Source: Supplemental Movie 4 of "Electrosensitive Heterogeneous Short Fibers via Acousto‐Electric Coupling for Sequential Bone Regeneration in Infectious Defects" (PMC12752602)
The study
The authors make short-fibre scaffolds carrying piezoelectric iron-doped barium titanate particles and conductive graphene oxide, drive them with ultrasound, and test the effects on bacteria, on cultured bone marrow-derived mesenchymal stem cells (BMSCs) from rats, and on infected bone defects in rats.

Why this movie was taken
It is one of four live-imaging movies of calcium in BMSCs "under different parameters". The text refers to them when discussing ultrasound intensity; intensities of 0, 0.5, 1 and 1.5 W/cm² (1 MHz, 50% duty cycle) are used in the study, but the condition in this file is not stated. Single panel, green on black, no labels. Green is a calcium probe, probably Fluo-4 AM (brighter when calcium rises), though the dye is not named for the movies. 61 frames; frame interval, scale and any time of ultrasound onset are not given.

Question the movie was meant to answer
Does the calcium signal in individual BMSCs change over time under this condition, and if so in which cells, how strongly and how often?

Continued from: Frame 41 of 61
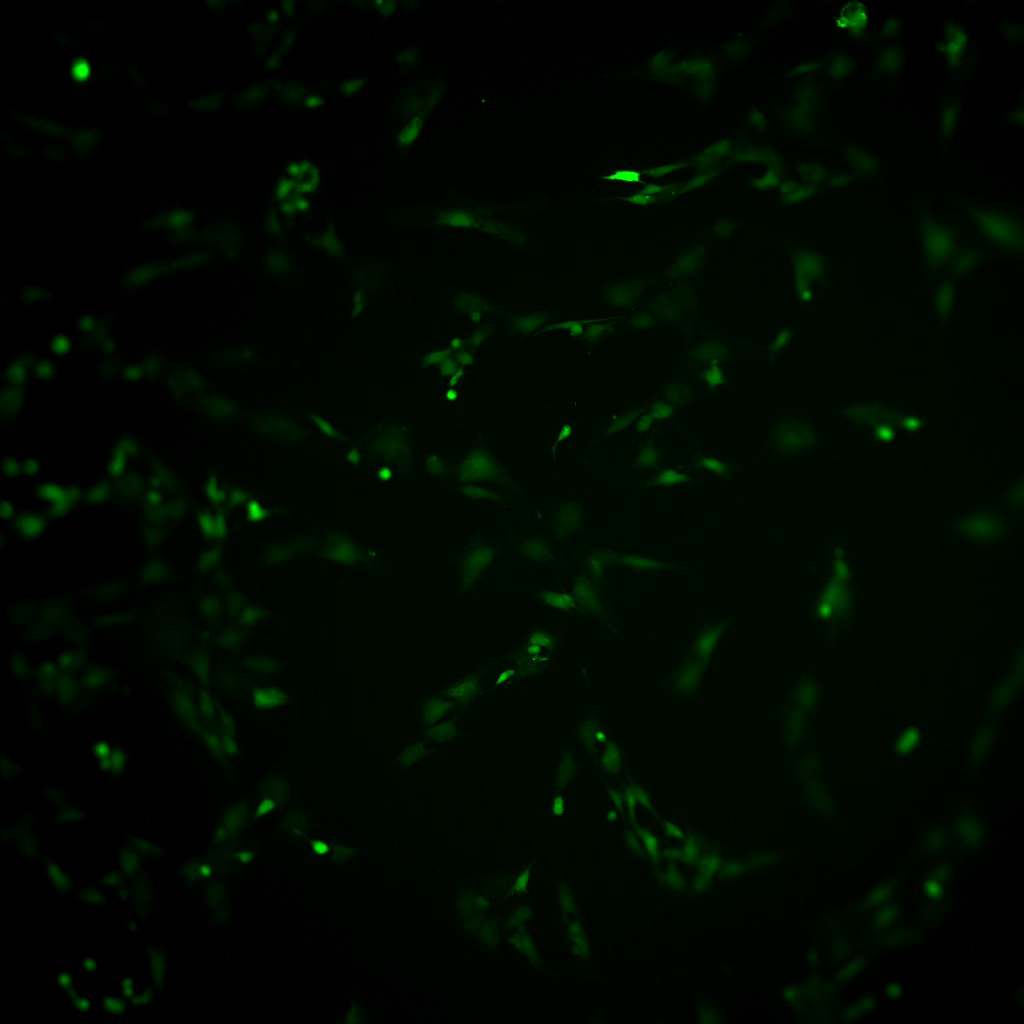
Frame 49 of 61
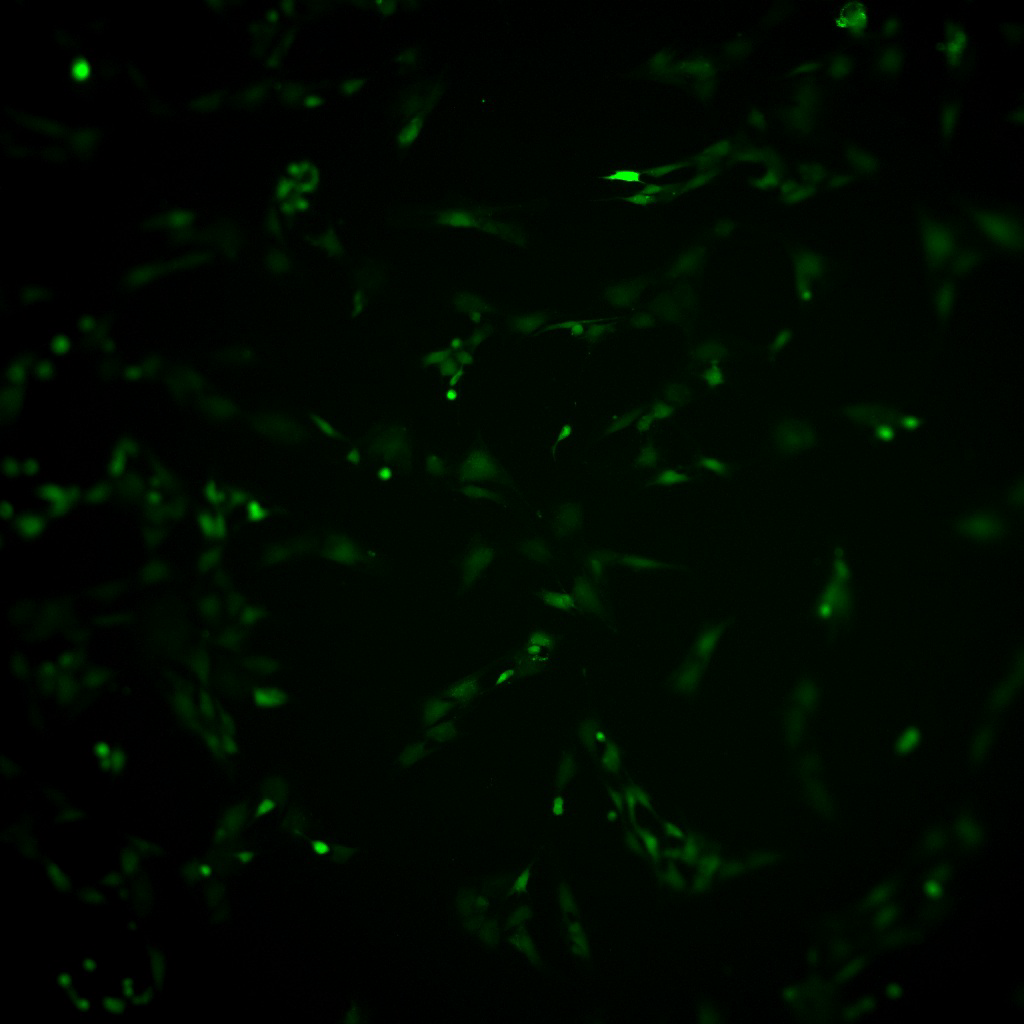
The stromal cells are quieter in this interval, though not silent. The elongated cell left of the central group shows a second, smaller peak at frame 43, and the bright-bodied cell below the centre a weak one at frame 46. The central oscillator and the dim cell at the left edge are both at baseline between spikes, so calcium leak and pumping are in balance there for now.

The dye in these cells has already reported repeated rises and recoveries, so the flat traces in most other cells mean that they had no transient large or long enough to detect, provided their dye is equally responsive. Cells with and without spikes lie side by side; in human MSCs, too, only a subset oscillates spontaneously (PMC4203723). The bright spindle cell looks saturated, so changes within it could be hidden. The peaks have become lower, which could reflect weaker release, smaller stores or some dye loss, and the pattern does not identify the ultrasound intensity used.

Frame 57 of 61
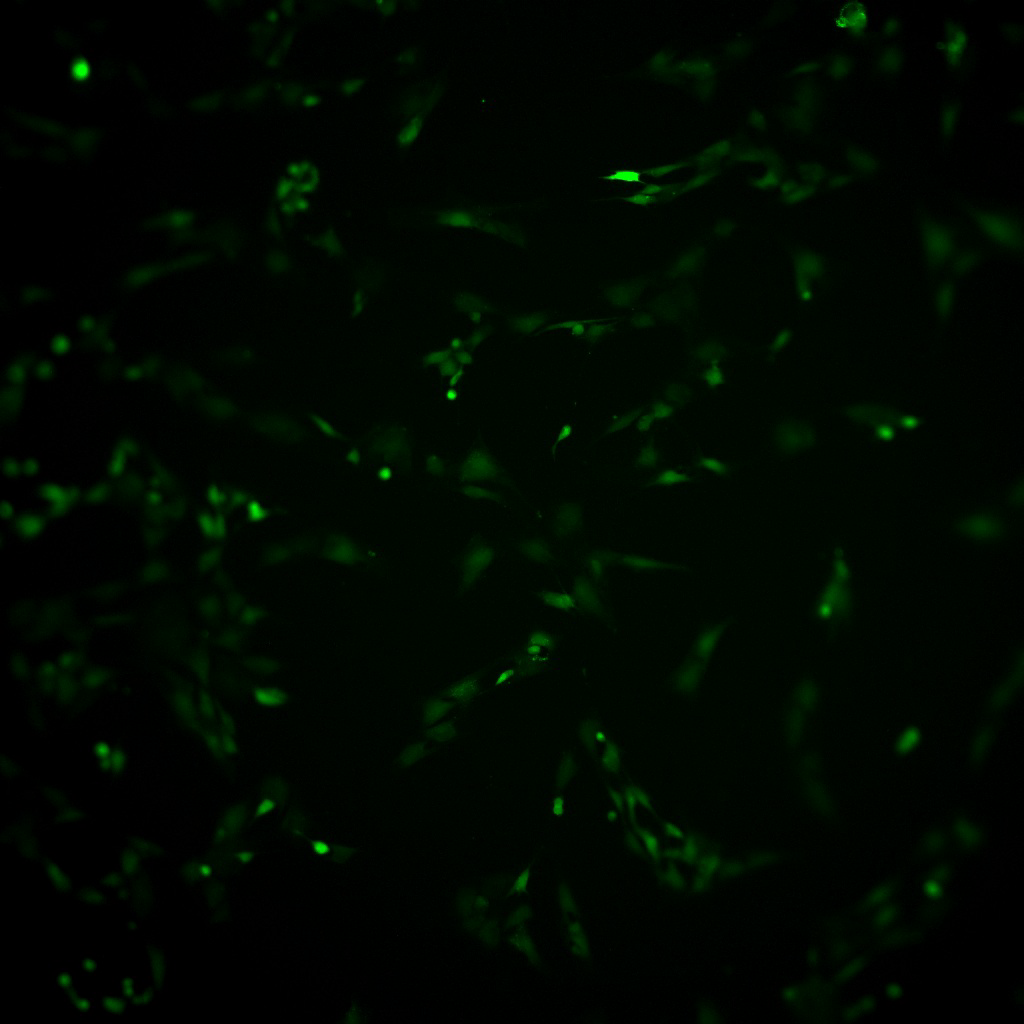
The dim cell at the left edge fires its fourth spike, again about doubling its signal near frames 55 and 56. Its intervals of 16, 14 and 18 frames show a release-and-refill cycle that keeps roughly the same pace. The central oscillator manages only a small rise, about a quarter above baseline, at frame 57, much weaker and later than its earlier spikes. The elongated cell left of the central group creeps upward.

The two cells differ in rhythm and are far apart, which favours internal pacing over a common drive. A weakening oscillator could be losing store calcium, receptor sensitivity or responsive dye, and this movie cannot say which. The upper cell of the pair right of centre stays low after its rebound, and the bright spindle cell and compact, round cells remain steady. No signal passes along the strands, and nothing here can be assigned to ultrasound.

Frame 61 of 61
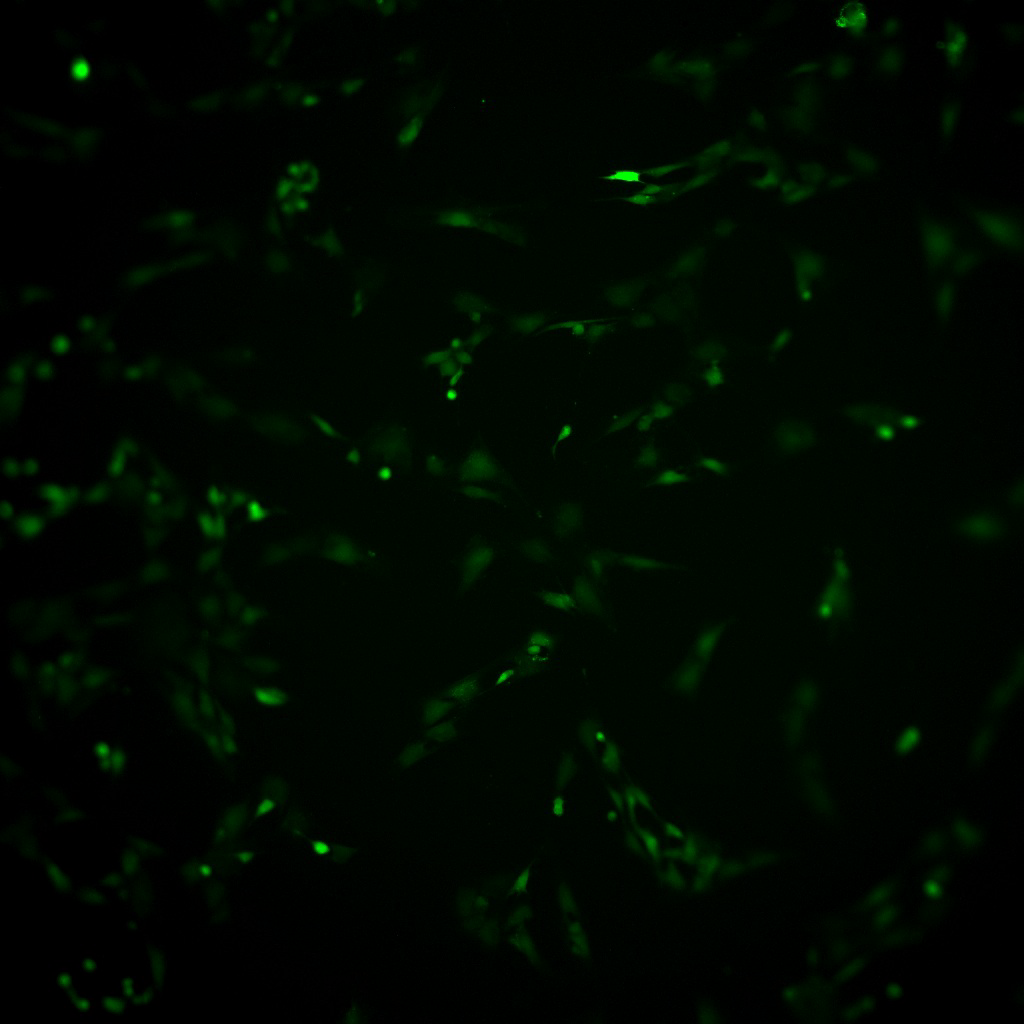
One stromal cell is still signalling at the end: the elongated cell left of the central group peaks at frame 59, about a fifth to a quarter above its level just before, and is falling by frame 61. The central oscillator and the left-edge cell return to baseline, and the rest of the population is flat.

The movie therefore shows repeated, unsynchronised calcium transients in a small minority of cells, with no wave and no response shared by the population. Reticulum release cycling against pumping, with influx to refill the stores, is the likely mechanism, but no blocker or calcium-free medium tests it here. Spontaneous activity alone would explain the pattern, and ultrasound could also be changing how many cells fire or how often. The onset, frame interval and an unstimulated recording of the same culture are needed to separate these. The bright spindle cell and compact, round cells end as they began, as a lasting difference and not as observed signalling.

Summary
Most stromal cells hold their calcium steady through the movie, but a small minority, about a dozen of some 250 measured, fire calcium transients. The clearest oscillator is a dim, spread cell near the centre, which peaks at frames 6, 20, 28, 40 and weakly 57, doubling its signal at frames 20 and 28. A dim cell at the left edge spikes at frames 8, 24, 38 and 56. Others fire two or more times, or once. In the pair right of centre, the upper cell falls by about 60% from frame 2 to frame 10, rebounds by about half at frame 16 and then stays low, while its partner does not follow.

Reticulum release cycling against pumping, with refilling by influx, is the likely mechanism; ATP or gap junctions could share a rise, but none was seen to spread. The bright spindle cell stayed bright and isolated, and its signal is clipped. The background changes unevenly and slowly, so slow dimming or brightening is not evidence of calcium change.

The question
Yes: calcium changes over time in individual cells, but only in a few. Spikes rise in one to three frames, last about three to six, and add roughly a third to a full baseline; slower elevations last about ten frames. The two clearest oscillators repeat every 8 to 18 frames. Peaks bunch somewhat at frames 28 to 33, but no more than chance overlap could plausibly give. No wave or population-wide rise occurs.

Whether ultrasound causes these transients is not answered, because intensity, onset and frame interval are unknown. In human adipose-derived MSCs, similar asynchronous oscillations occur without stimulation, with a median interval of 100 s (PMC4999807). The same measurement finds repeating cells in Supplemental Movies 1 and 3 but none in Supplemental Movie 2; their conditions are also not stated. Clipped cells could hide changes.

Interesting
1. The central oscillator and the left-edge cell keep different rhythms, and the central one weakens late. Store depletion, receptor desensitisation or dye loss could explain the weakening. Confidence is high for the spikes, low for the cause. Recording in calcium-free medium, with SERCA or IP3-receptor blockers, would test the source.

2. Only the upper cell of the pair right of centre falls and rebounds. The cells touch but do not share the signal, so coupling there may be weak. Confidence is high for the change, low for coupling. Dye transfer or a gap-junction blocker, with a membrane marker, would test this.

3. A compact cell at the right rounds up and brightens between frames 8 and 24, and an elongated cell in the left cluster shortens after about frame 40. Contraction or partial detachment is possible, and greater thickness could raise the signal without calcium. Confidence is high for the shape changes, low for the cause. A ratiometric dye and myosin inhibition, with and without ultrasound, would help.

